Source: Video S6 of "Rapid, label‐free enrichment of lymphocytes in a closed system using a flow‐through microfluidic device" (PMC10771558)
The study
The authors build a PDMS device based on controlled incremental filtration to sort cells in human leukapheresis samples. In each element, a central (retentate) channel is separated from two side (filtrate) channels by rows of filtration gaps; a small fraction of the central flow is siphoned through each gap. 'Separator' elements feed downstream 'concentrator' elements. A peristaltic pump drives the flow.

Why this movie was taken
To view flow in the gaps at different pump rates. Red blood cells pass through separator and concentrator elements at 4, 5 and 6 mL/min; the rate is printed in yellow in the frames. The images are greyscale, with no fluorescent marker mentioned. The central channel runs vertically between the two columns of gaps, with a side channel on each outer side. Which element type is in a given segment is not certain from the frames supplied. Channels are about 140 µm deep; no scale bar, clock or frame interval is given.

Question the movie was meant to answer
How do red cells move in and through the filtration gaps, and does this depend on flow rate or element type?

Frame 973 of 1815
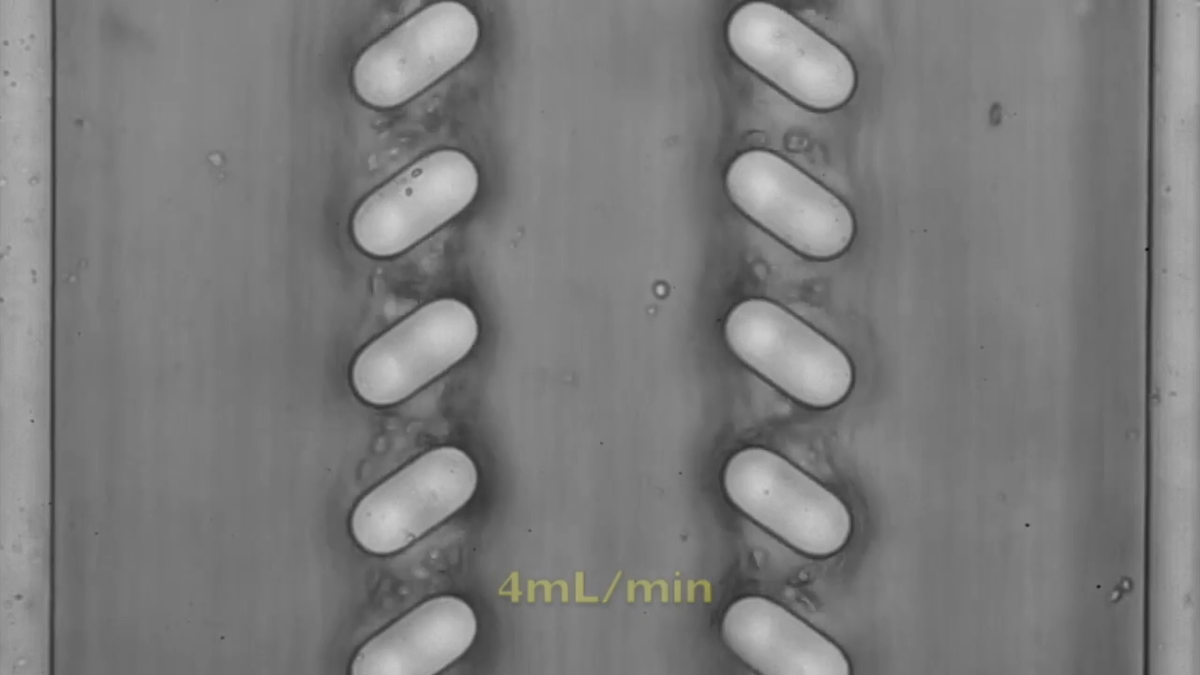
Red blood cells are being pumped past two rows of posts in a separator element, titled at 4 mL/min, after three concentrator recordings titled at 4, 5 and 6 mL/min. In controlled incremental filtration, cells are not simply sieved: each gap siphons a thin layer of fluid from beside the posts, and it is that small flow share, not the roughly 20 µm gap width, that sets the size cutoff (PMC9376077). Red cells and platelets can leave with that layer, while larger leukocytes tend to stay central. The gaps here are only about two to three red-cell diameters wide. In the concentrator, at every rate, red cells also resolved mainly in the gaps, turned over without clogging, and left a broad, dark band along the central-channel ends of the posts.

In the separator at 4 mL/min, the stream is probably already fast, because the open channels show lengthwise streaks rather than separate cells. Many small, rounded or elongated bodies are resolved in the gaps, so cells there are probably slower, circulating locally or lodged; one frame cannot separate these, nor show flow direction. The dark band beside the posts is narrower and paler than in the concentrator, so it could be a thinner layer of crowded red cells, with optical shading possibly adding to it. The few sharp bodies in the open channels, including one ringed, cell-like object in the centre, are probably stuck to a wall.

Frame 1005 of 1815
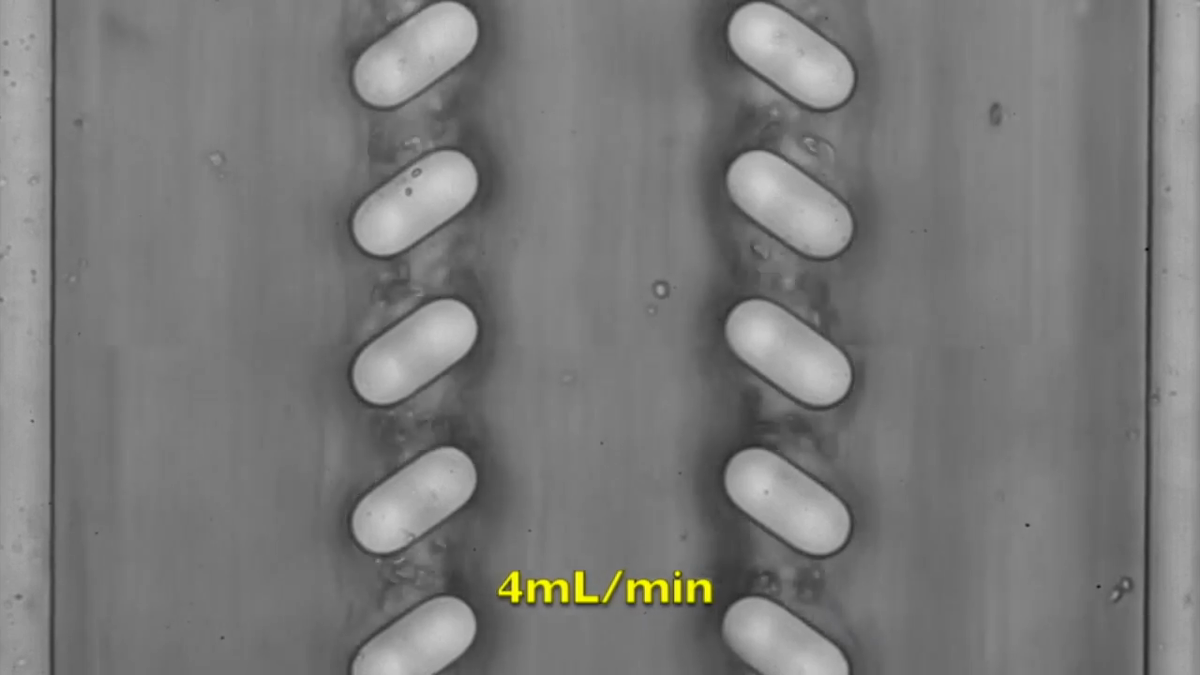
Red cells in the filtration gaps are being continually rearranged or replaced, so most are not lodged there, which settles one of the options I left open. In the same gap, the cluster of small bodies has a new number and layout each time it is sampled, and no gap fills up progressively. The ringed object in the central channel and the specks in the side channels stay exactly in place, confirming that they are stuck to a surface.

The gap cells still appear as separate rounded, elongated or angular bodies, while the open channels remain streaked. The gap flow is therefore probably slower, as expected if each gap takes only a small share of the stream. The varied outlines fit soft discs tumbling, bending or overlapping through the channel depth. Because no single cell can be followed between samples, cells may be crossing to the side channel, circulating between the posts, or both. The steady dark margins remain ambiguous.

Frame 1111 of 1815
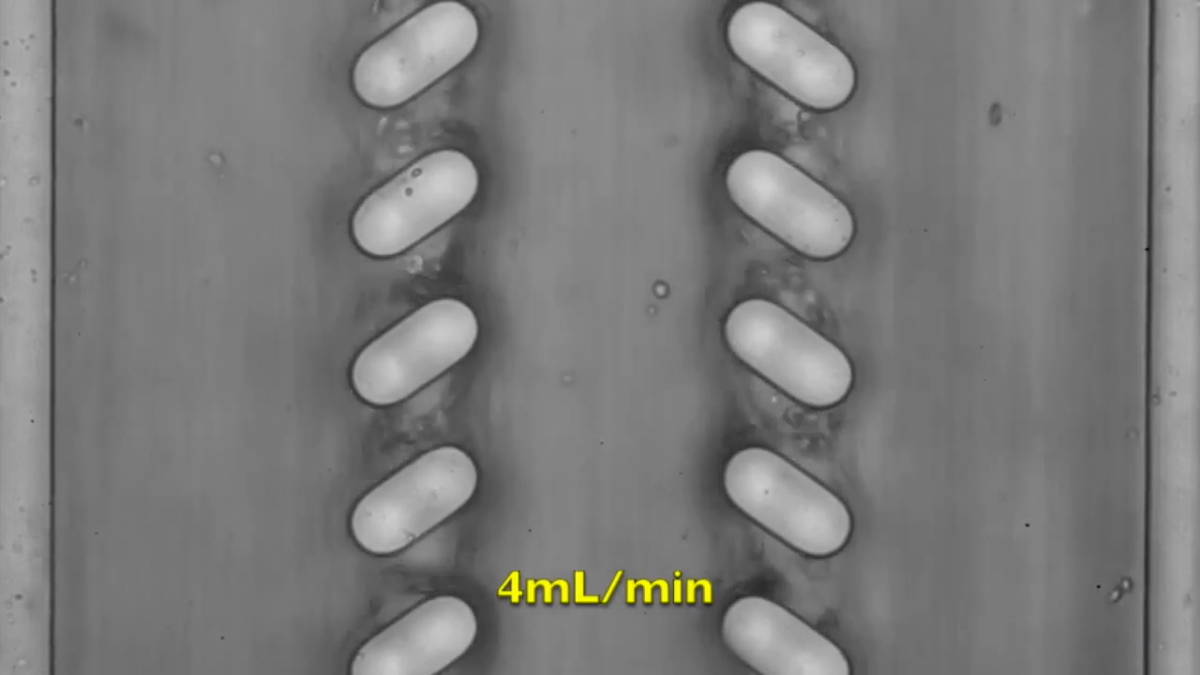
Red cells in the gaps keep turning over at an unchanged 4 mL/min, with no sign of clogging. Each gap alternates between a cluster of distinct bodies and a smoother, nearly featureless state. The gaps do this independently: now several hold clusters, while the lowest complete gap on one side shows few resolved cells. A pump pulse would probably affect all gaps together, so local causes are likelier, such as uneven arrival of cells, small unsteady eddies between the posts, or cells drifting in and out of focus through the deep channel.

I called the dark margins steady, but that holds only for the shading close around the posts: the darker wisps within and beside the gaps change shape and strength. Those wisps are therefore probably moving, crowded red cells, though the fixed shading could still be optical. The stream remains streaked and the stuck objects stay put, so net transfer to the side channels is still unmeasured.

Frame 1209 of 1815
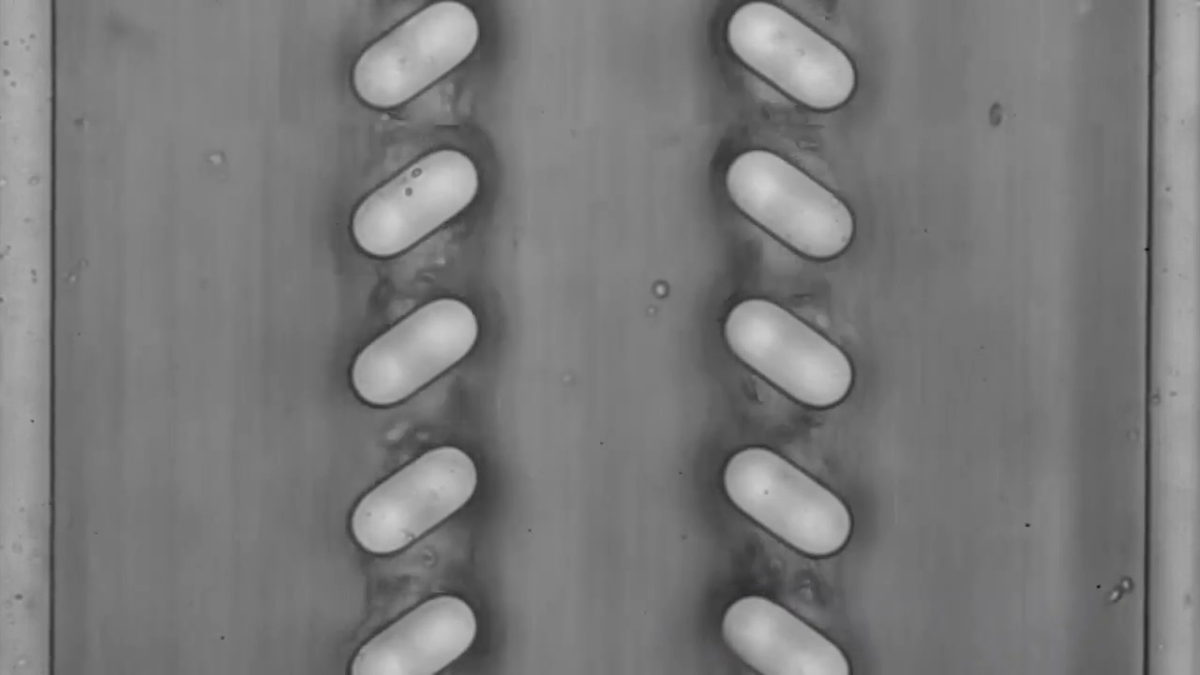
Red cells keep exchanging through the gaps without accumulating, and the flow looks much as it did before. The lowest complete gap that looked nearly empty on one side has since refilled and now holds dark, crowded cells, while its upstream or downstream neighbours have changed their own clusters. Sparse occupancy is therefore a passing state of any gap, not a blocked or dead position, which supports uneven local arrival or small unsteady eddies.

The resolved cells lie mainly within the gaps and toward their side-channel ends, whereas the edge facing the central stream is more often dark and smeared. Cells probably slow as they leave the fast stream, but no track shows them crossing. Some are narrow or curved, either discs seen edge-on or soft cells bent by shear.

The 4 mL/min label has now gone, so this frame's rate is unstated; the unchanged streaks and gap patterns give no evidence of a faster flow.

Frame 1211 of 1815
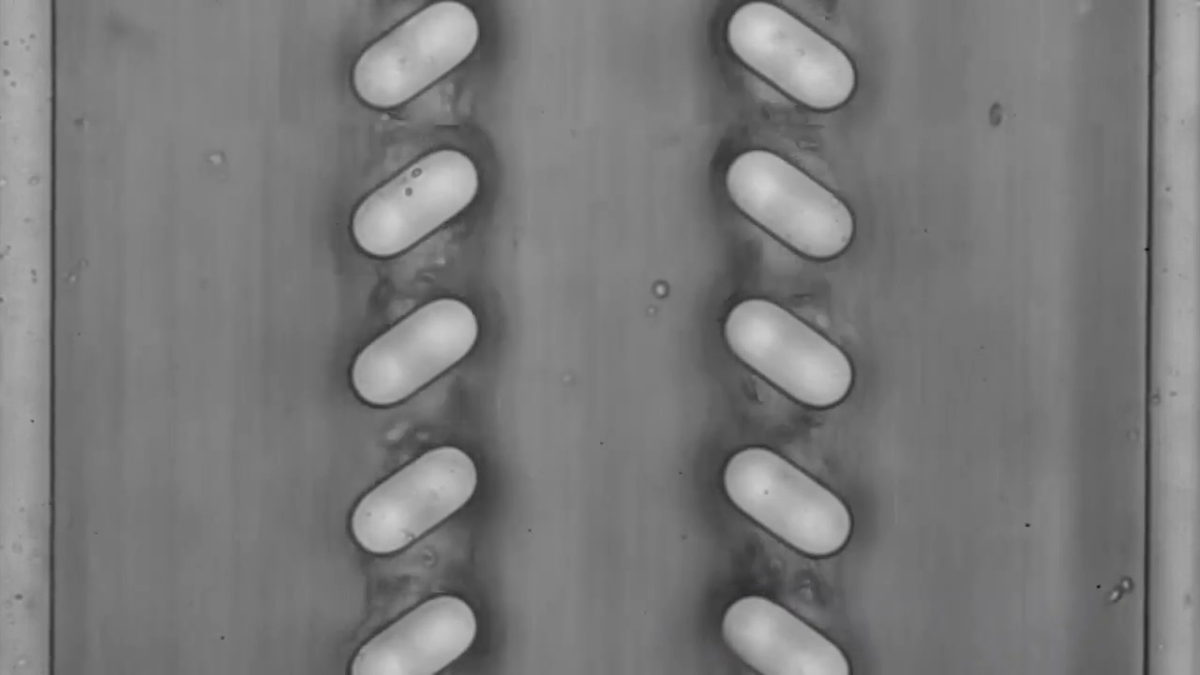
The red cells show no resolvable change over these two frames. Every gap keeps the same cluster in the same layout, and even the fine lengthwise streaks in the central and side channels are unchanged.

This is unlikely to mean that the cells have stopped or lodged. The streaks are left by cells moving too fast to resolve, so in live flow their pattern should vary, and halted cells should sharpen into separate discs rather than stay smeared. The likelier reading is that the same recorded image is being shown twice, either as a repeated frame or as a hold near a change of segment, where the rate label has already gone.

The pair therefore says nothing about cell speed, crossing into the side channels or the effect of pump rate. The turnover seen across the earlier, wider-spaced samples still stands as the evidence that gap cells exchange.

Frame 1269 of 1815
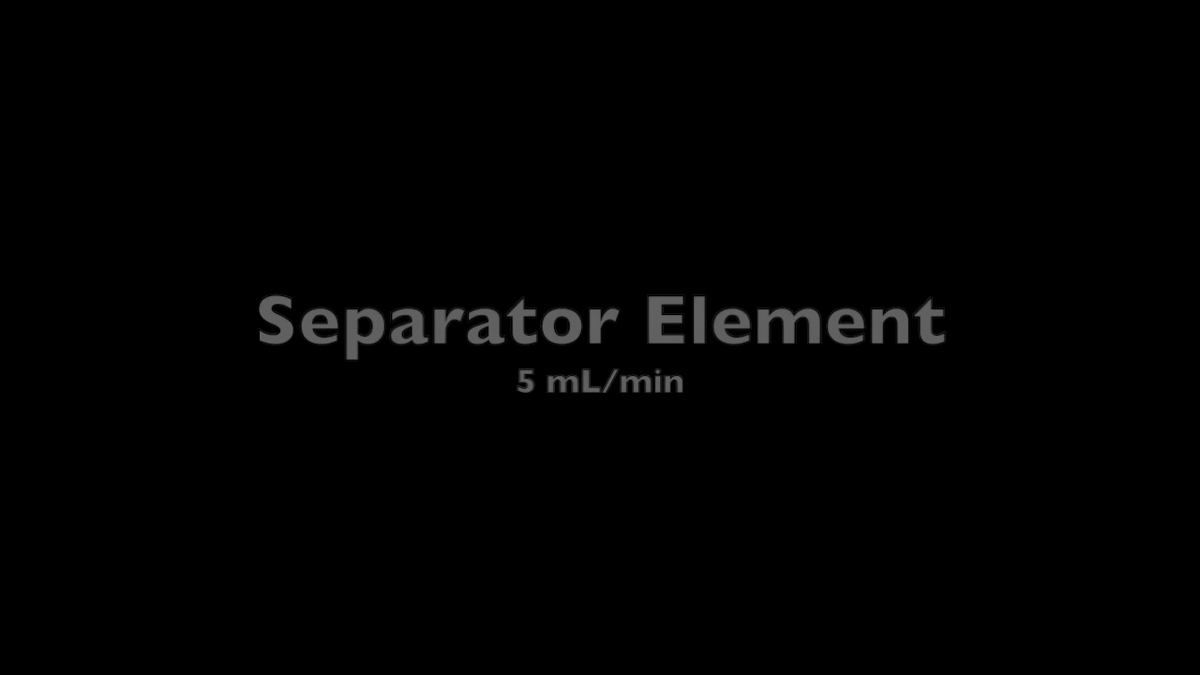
No cells are in view over this interval: the 4 mL/min recording has ended and a title announces a separator element at 5 mL/min. This supports my reading that the identical pair of images was a hold at a segment change, not halted flow. The segment just watched was itself titled as a separator, so the next red cells can be compared with it at the same element type.

The rise is only 25%. In purely laminar flow, the share siphoned through each gap is set mainly by channel resistances, so cells should move faster along nearly the same paths. The soft walls could alter this: in a related device, channels bulged at higher rates (10 to 30 mL/min) and less of the stream was drawn off as filtrate (PMC9376077). If inertia matters around the posts, the suspected eddies could strengthen or shift, changing how long cells linger in the gaps. Higher shear could also stretch these soft cells more. None of this is tested yet.

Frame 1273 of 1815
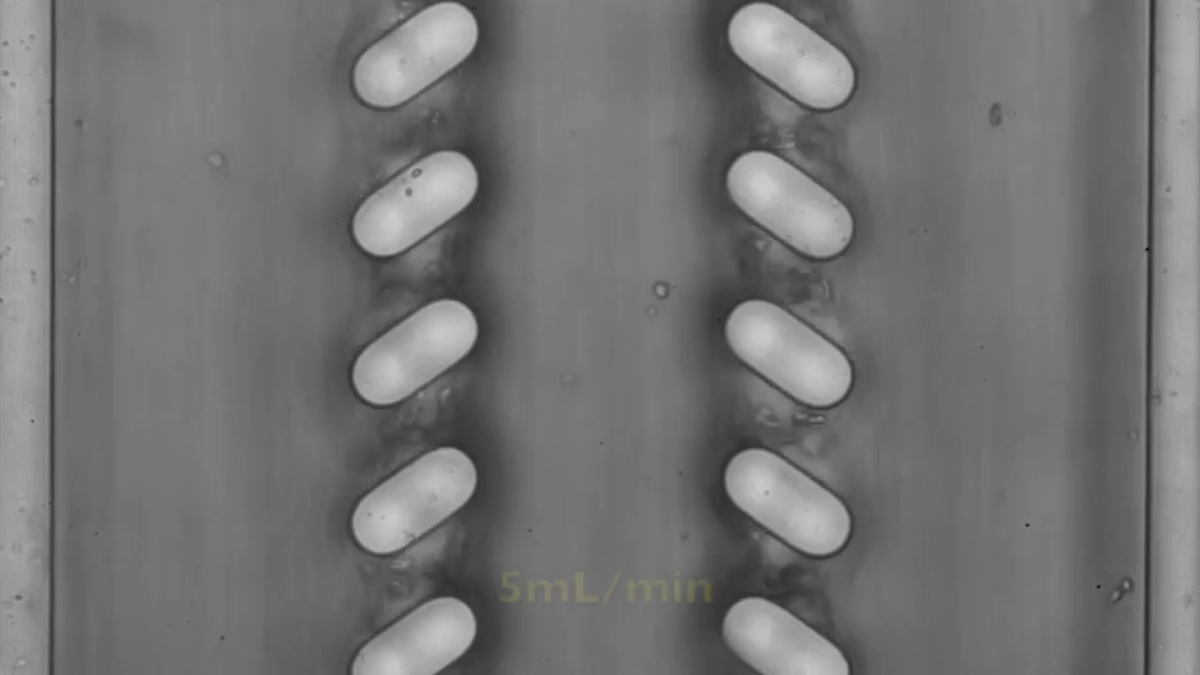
Red cells are again flowing past the separator posts, now at 5 mL/min, and they absorb more light than in the 4 mL/min recording. The central and side channels are each about 5% darker, and the band along the central-channel ends of the posts is about 13% darker, while the posts and the walls outside the channels are equally bright and the post edges equally sharp. The added darkness therefore comes from the flowing suspension, not from lighting or fixed shading: more red cells are probably in the field, and they are most concentrated beside the posts. Pump rate may have caused this, but a more concentrated feed would look the same.

The basic pattern persists: lengthwise streaks in the open channels, with individual cells resolved almost only in the gaps, which are probably still the slower part of the system. No gap looks packed. The ringed object and its faint companions stay sharp in the central channel, so they are probably wall-stuck.

Within several gaps, the few distinct, bright-edged cells lie near the lower face of the post above, while darker, smeared material lies further across. The slanted post may shelter a slow pocket while a crowded layer passes beside it; one frame cannot show cell direction, speed or crossing.

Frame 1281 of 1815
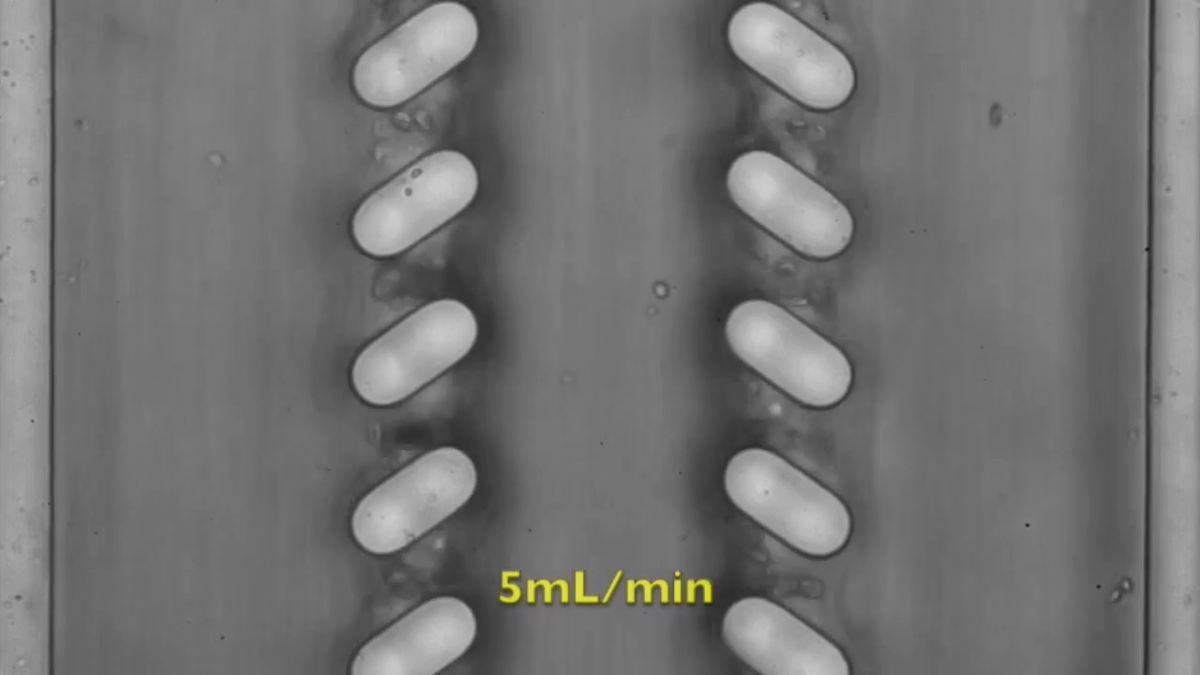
Red cells in the gaps keep turning over at 5 mL/min: within this short interval every gap has taken on a new cluster, and none has clogged. The turnover is too fast to match cells between samples, so it shows exchange but not direction, and it cannot be ranked against 4 mL/min. The ringed object and its companions have not moved in the central channel, which confirms that they are stuck.

Distinct cells now lie in mid-gap, along the post below and at the side-channel end, so my earlier suggestion of a slow pocket beneath the upper post is weakened; the slower zone probably spans much of the gap and shifts. A compact dark patch has appeared in one gap beside a narrow, upright cell. Because it is new, it is probably red cells overlapping through the channel depth rather than fixed shading.

Rounded, angular and narrow outlines still coexist, as expected of tumbling soft discs, with no clear sign of extra stretching at this rate.

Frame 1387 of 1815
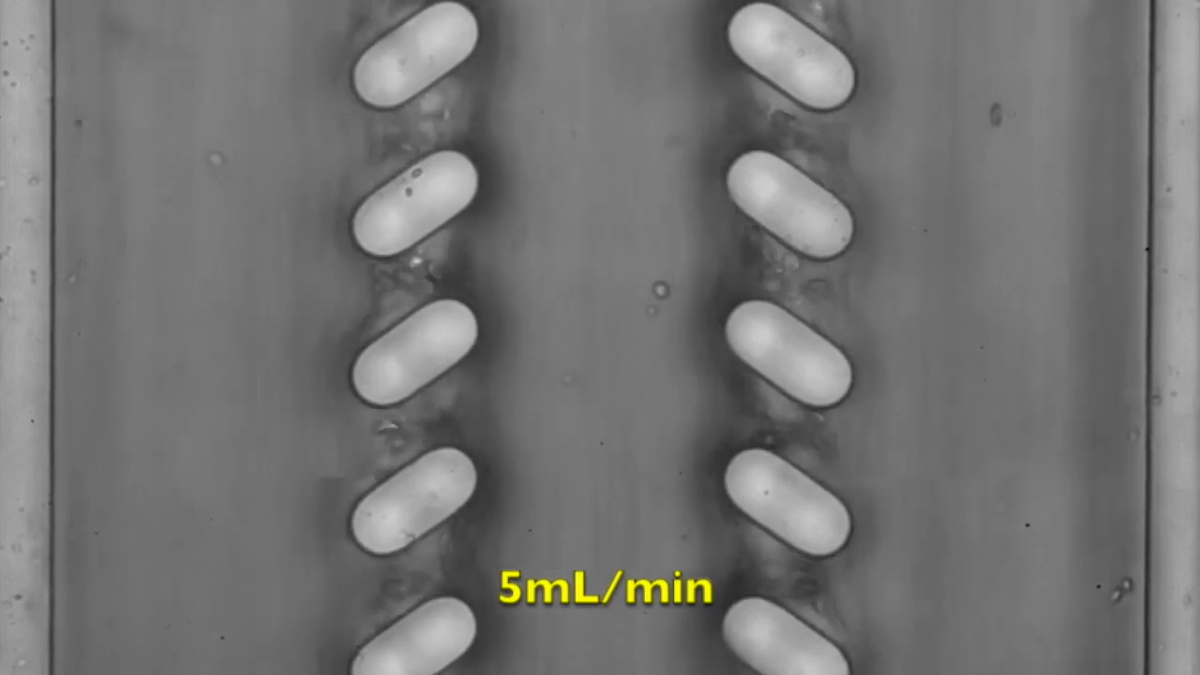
Red cells keep passing in and out of view in the gaps at a steady 5 mL/min, with no net build-up, so the separator looks to be running in an unclogged, statistically steady state. The compact dark patch I noted has dispersed, and other dark wisps have come and gone in neighbouring gaps. This supports a transient overlap of cells rather than fixed shading, whereas the dark band along the central-channel side of the posts persists and may still be partly optical.

Fewer cells now show complete outlines. Several gaps instead hold short, bright, curved flecks beside dark smears, and these flecks are brief and change gap. They are probably tumbling discs that refract light strongly when tilted or edge-on, though bending by shear could look alike. Because the rate is unchanged, this reflects fluctuating cell orientation, depth or local speed, not a response to pumping. Crossing into the side channels still cannot be tracked.

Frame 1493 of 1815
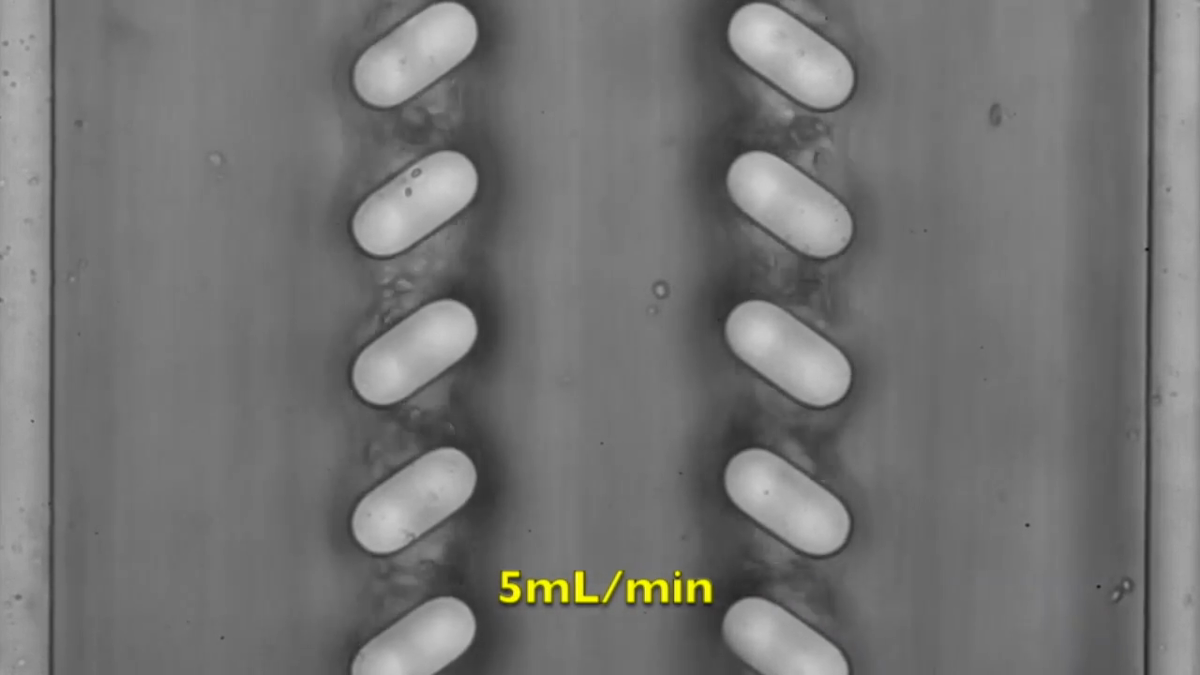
Red cells keep replacing one another in the gaps at 5 mL/min, and the separator shows no lasting change: no gap fills, empties or clogs. The gap below the post with two fixed spots goes through several states, from a bright fleck, to a nearly featureless smear, to a tight, bright-edged clump, and now to a loose cluster of small rounded and curved bodies. The clump is gone by the next sample, so it was probably cells overlapping in depth or a brief loose aggregate, not a lodged plug.

Cells with fuller outlines are visible again in several gaps, so the flecks I described were a passing state, which fits soft discs changing tilt and depth as they tumble. Wisps at the gap mouths still vary, while the dark band hugging the central-channel ends of the posts keeps its scalloped shape and its average depth. Because it is deeper than at 4 mL/min while the posts are equally bright, at least part of it is probably a steady, crowded layer of red cells rather than shading. Cell direction and transfer remain unresolved.

